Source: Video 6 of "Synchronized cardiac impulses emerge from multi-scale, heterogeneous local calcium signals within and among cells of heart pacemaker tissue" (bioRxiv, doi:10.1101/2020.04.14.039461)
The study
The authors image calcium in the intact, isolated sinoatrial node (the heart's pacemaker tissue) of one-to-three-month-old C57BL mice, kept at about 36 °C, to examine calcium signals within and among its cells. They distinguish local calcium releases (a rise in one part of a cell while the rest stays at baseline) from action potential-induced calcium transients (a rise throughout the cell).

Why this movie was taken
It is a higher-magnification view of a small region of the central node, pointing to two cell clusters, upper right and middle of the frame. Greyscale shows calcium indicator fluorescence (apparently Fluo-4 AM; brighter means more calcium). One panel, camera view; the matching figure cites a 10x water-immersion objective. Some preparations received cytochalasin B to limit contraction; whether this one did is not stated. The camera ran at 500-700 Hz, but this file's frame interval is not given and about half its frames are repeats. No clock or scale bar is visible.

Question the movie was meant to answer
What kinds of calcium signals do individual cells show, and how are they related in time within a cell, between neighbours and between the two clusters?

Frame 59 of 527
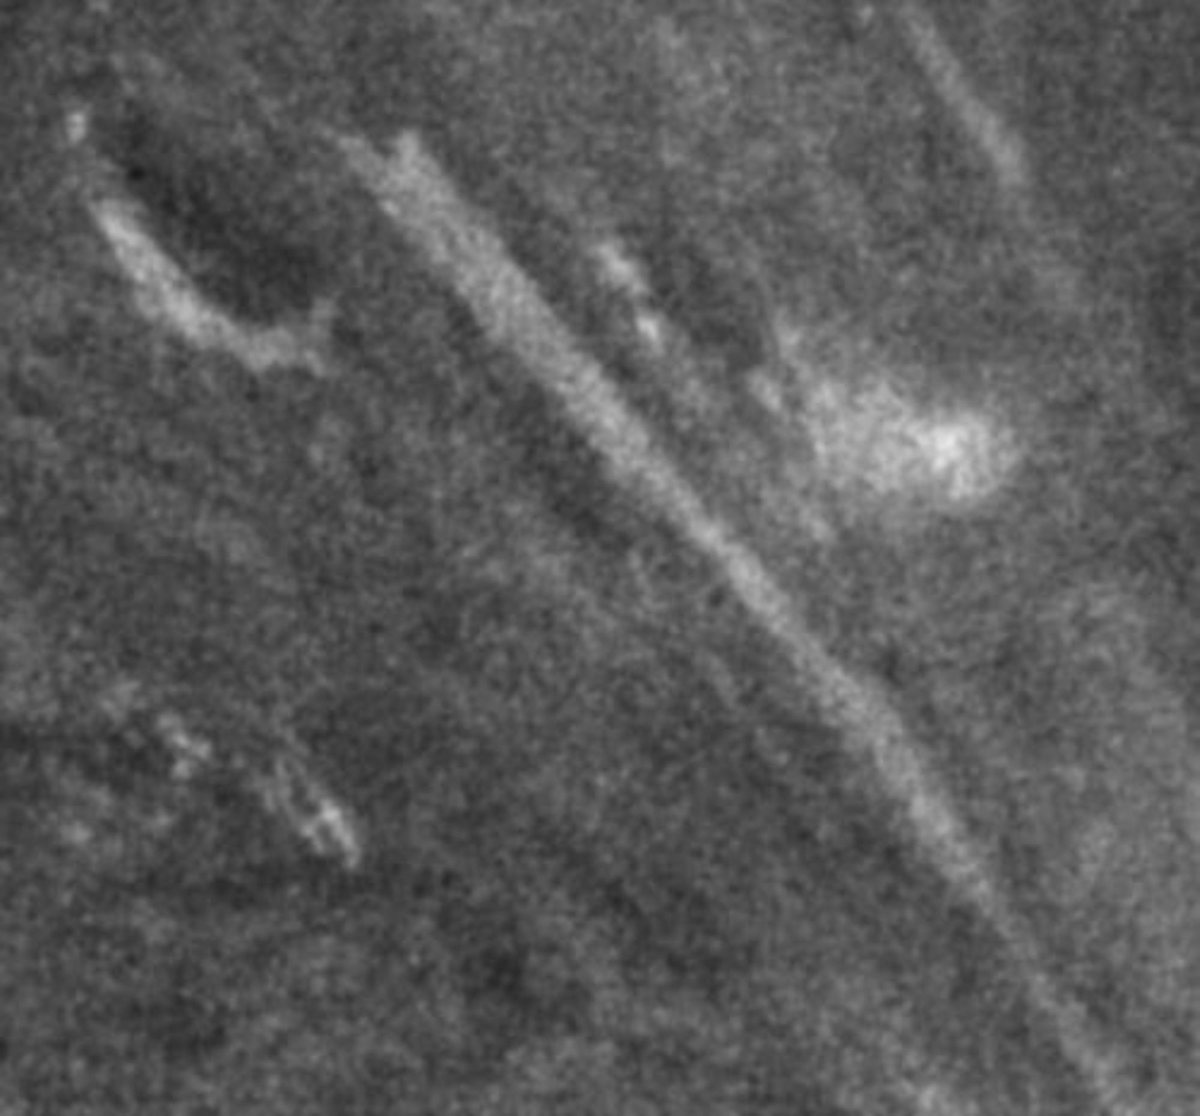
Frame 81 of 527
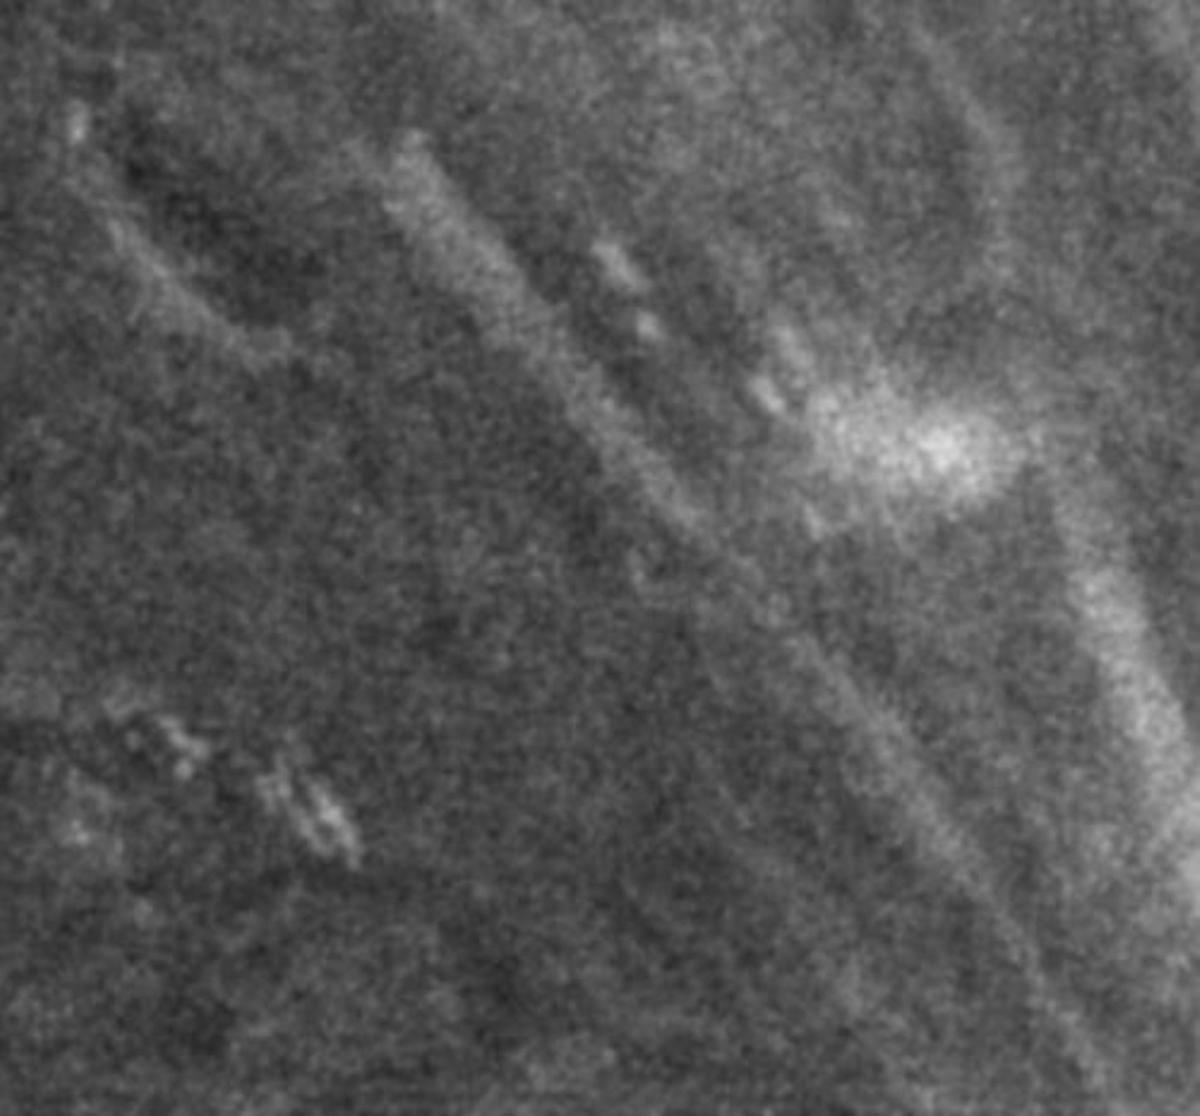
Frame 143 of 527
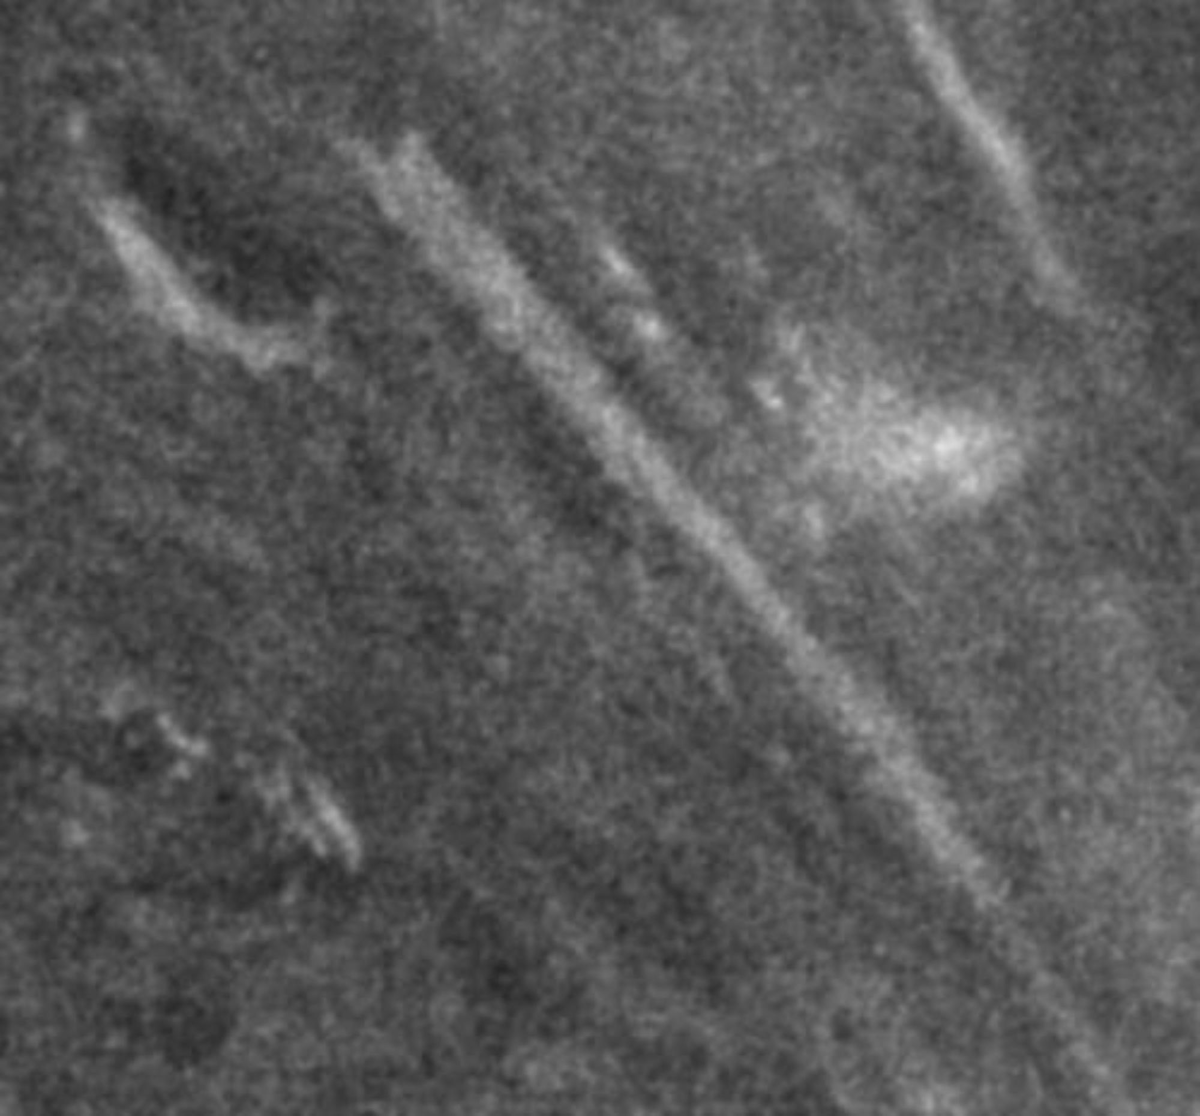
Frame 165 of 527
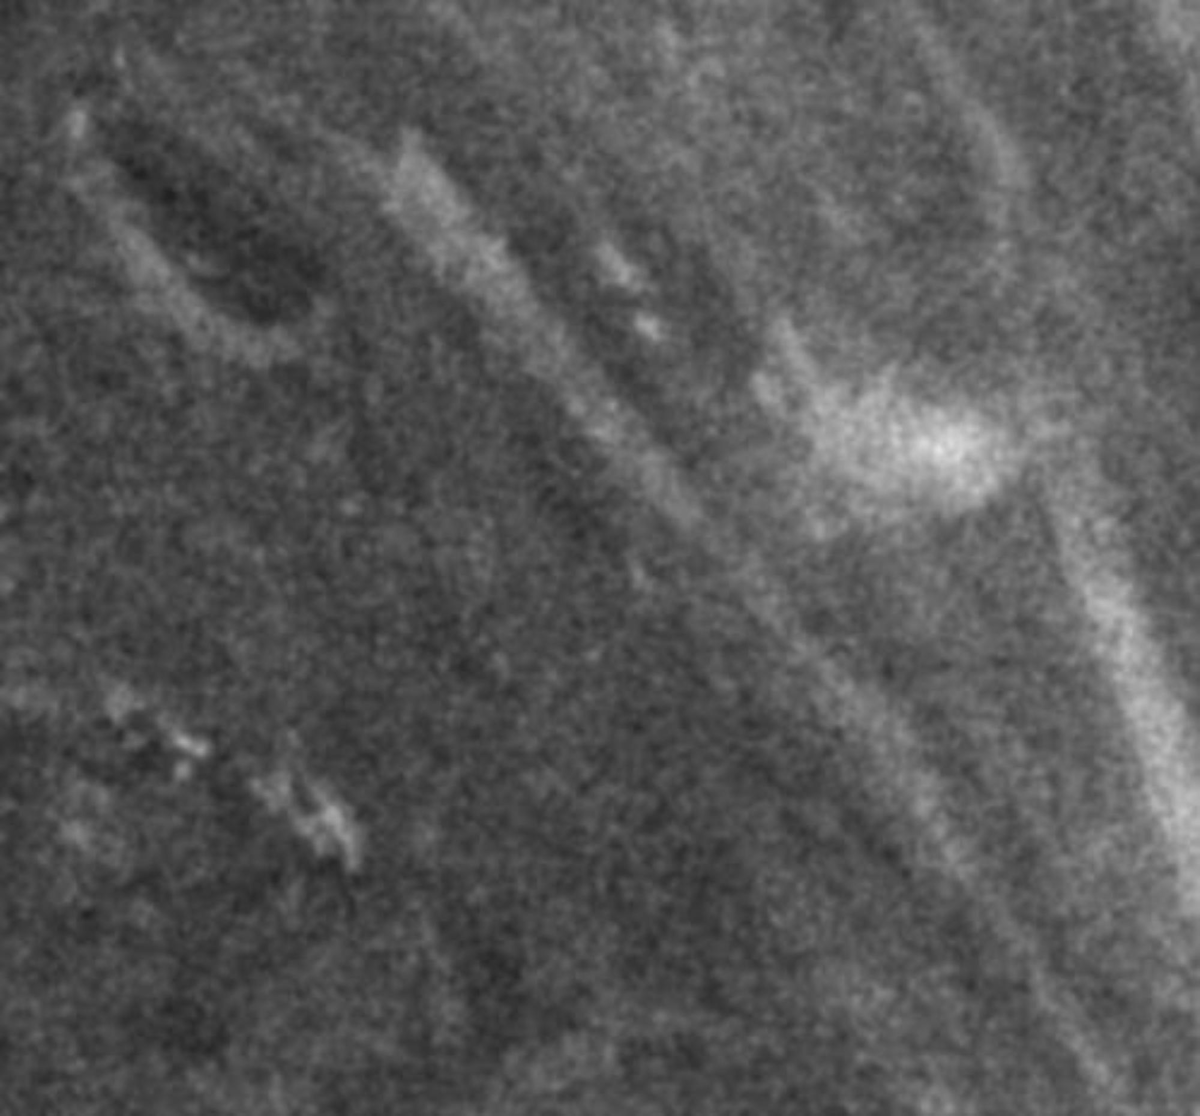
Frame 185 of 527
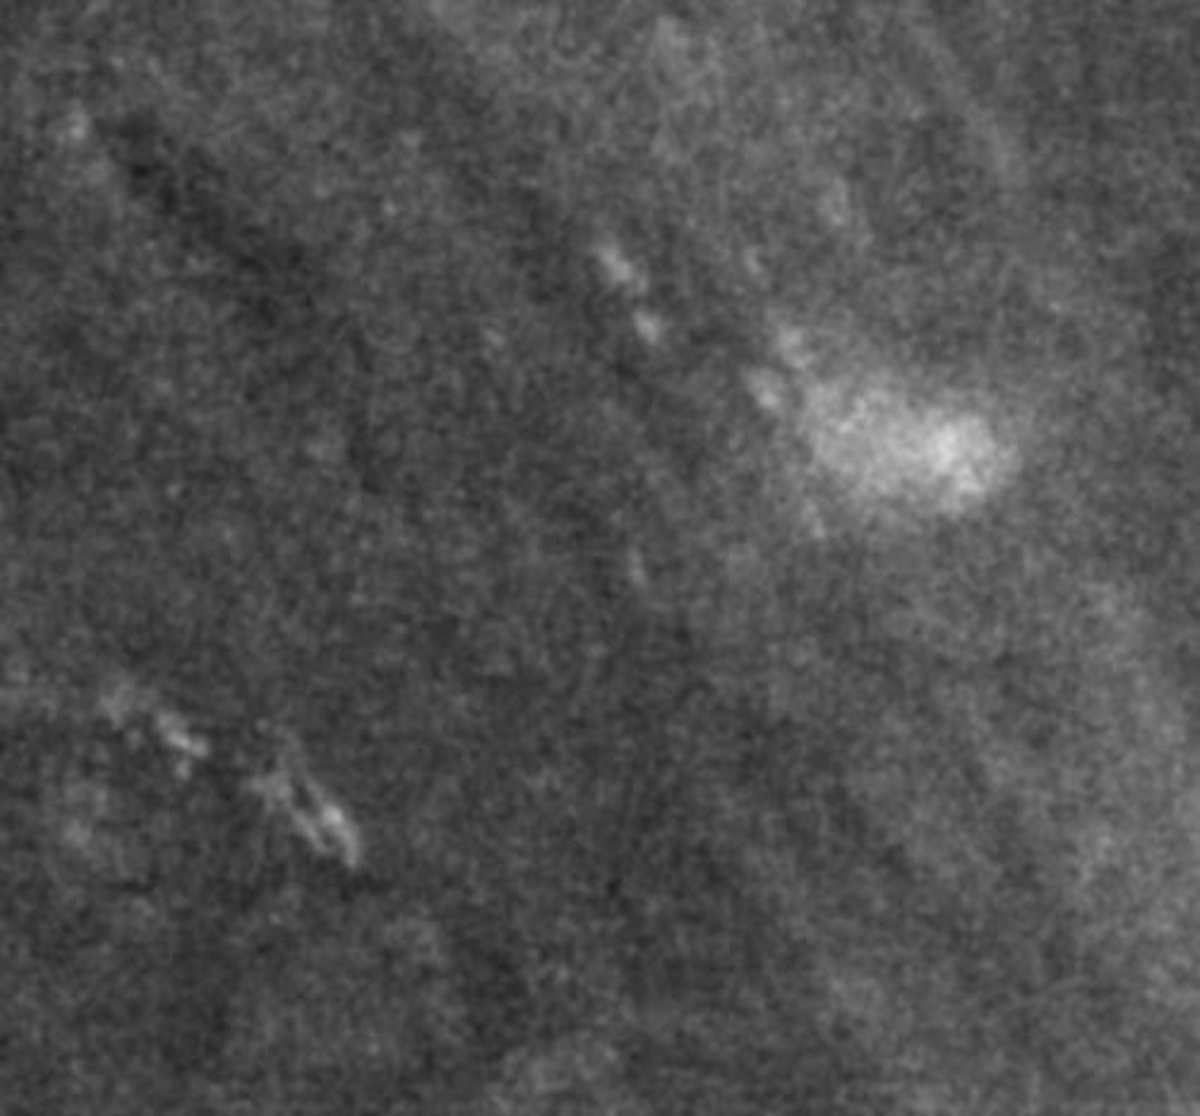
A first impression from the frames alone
Local calcium release builds up across several neighbouring cells before every firing of the central group. Frames: in all six central cycles (firings near 57, 142, 225, 308, 391, 478), small spots appear and widen in the strand and in dim flanking cells about 15 to 38 frames beforehand (for example 46, 136, 223, 307, 391, 477). The strand then fills within about two frames. Established: diastolic release can drive inward exchanger current in isolated pacemaker cells. Inference: the late-diastolic build-up may be a property of a local group, with several cells adding depolarizing current, and not of one cell alone. A shared depolarization that raises release in all of them is an alternative.

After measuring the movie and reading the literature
Neighbouring pacemaker cells build up calcium before firing
In one small patch of mouse pacemaker tissue, small calcium releases began in several adjoining cells about 30 to 60 milliseconds before each of six beats, as the authors already report, but the movie also suggests that neighbours they labelled as never firing do flash with the beat.

Each beat of the central strand is preceded by small calcium releases gathering in the cells around it. I confirm this in 6 of 6 cycles and in all 4 objects measured. The strand fires at frames 58, 142, 225, 309, 392 and 479. After each firing the flanks decay to a quiet period, then spots appear and spread as waves in a parallel cell to the north-east, a chain to the south-west and a thin strand below it; the bright strand itself shows few spots. The active fraction of the flanks climbs from at most 0.002 at 40-48 frames before firing to 0.53-0.70 just before it; two control lines stay at or below 0.011. Late diastole is favoured in every object (p = 0.0002), and gaps between cells stay nearly flat. If one frame is 2 ms, as Fig 7C implies, the lead is about 30-60 ms.

This is already in the paper. The Video 6 legend, text and Fig 7 report release in a neighbouring cell before every firing of this strand. Figs 5 and 6 show related cases, and the authors say cause is not proven. A later model builds on the idea. Of four other movies opened, Video 5 shows multi-cell build-up, Video 4 only weakly, and two were not testable.

Cause is untested. Voltage and block experiments cannot be done on this file. Build-up did not co-vary positively between cells, which gives no support to a group drive, though six cycles cannot exclude one. Separate release clocks reset by the shared firing are the simplest account; shared depolarization, neighbour current or a right-hand strand that flashes twice per cycle remain possible.

One point differs from the paper, which calls the south-west cell free of action potential-induced transients. In this movie, all 34 flank segments that had not yet released stepped by more than 10 grey levels within two frames of the strand's half-rise; at a sham time ten frames earlier 17 of 89 did. Segments with earlier release rise less, and that inverse relation is absent at four sham times, so travelling waves alone do not explain it. Against this, whole-line rise exceeds the diastolic maximum in 5, 5 and 6 of 6 cycles rather than all, some lower-strand segments fall, and 25 of 138 low gap segments also step, so overlapping firing tissue at another depth is not excluded. My inference, at about 0.6, is that these neighbours fire and early release hides part of their transient. It applies to this movie only.

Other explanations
1. Neighbours' release depolarizes and triggers the strand (reader's inference; the authors favour it and call it unproven). Required test, voltage plus block: not possible here. For: lead in 6 of 6 cycles. Against: 10% lead varies 16-32 frames while the cycle stays 83-87; no positive co-variation. About 0.35, compatible with the best explanation.
2. A shared late-diastolic depolarization raises release in all cells. Not excluded. For: equal phase locking. Against: same null co-variation. About 0.35, may coexist.
3. Drive from the right-hand strand, which flashes about every 43 frames and has an upstroke 26-34 frames before each central firing. Not resolved by; two or three of the flank leads are no tighter to it. About 0.1.
4. Out-of-focus light from the strand. Rejected for pre-firing spots: the strand is dark then and gaps are nearly flat.
5. Motion. Mean-image shift at most 0.1 binned pixel; discrete waves. Below 0.03.
6. Object count wrong (branched or overlapping cells). Three flanking objects are separate in the maps, but unlabelled; about 0.2.

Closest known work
Nearest: source preprint 10.1101/2020.04.14.039461 (opened, passages): same movie, same claim. What is left as new is only the firing of the labelled release-only objects. Journal version PMC9665107: tried, not in the open collection.
PMC9780451 (opened, passages): model in which four release-only cells drive one excitable cell, inspired by such recordings; same idea as the reader's, but simulated, with non-firing neighbours.
PMC8259512 (opened, passages): mouse SAN myocytes with sparks only or with whole-cell transients; no neighbour timing in the passages read.
PMC10150214 (opened, passages) and PMC13174630 (opened, passages): cite the source; nothing closer seen.
PMC3695077, PMC5612473 (not opened; search openings only): release timing and cycle length in single isolated cells.

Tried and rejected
Threshold mask of the strand merged it with the NE cell; replaced by a ridge-traced centreline. A straight line left the curved strand midway. Cross-cell co-variation: no positive coupling. Right-strand entrainment: unresolved. Video 4 firings mixed two events per cycle; redone. Mean step of cell against gap was ambiguous (SWlower 70% of pixels rise, gap 73%). Segment slope alone could be produced by travelling waves without firing, so sham reference times were added; that rival failed.

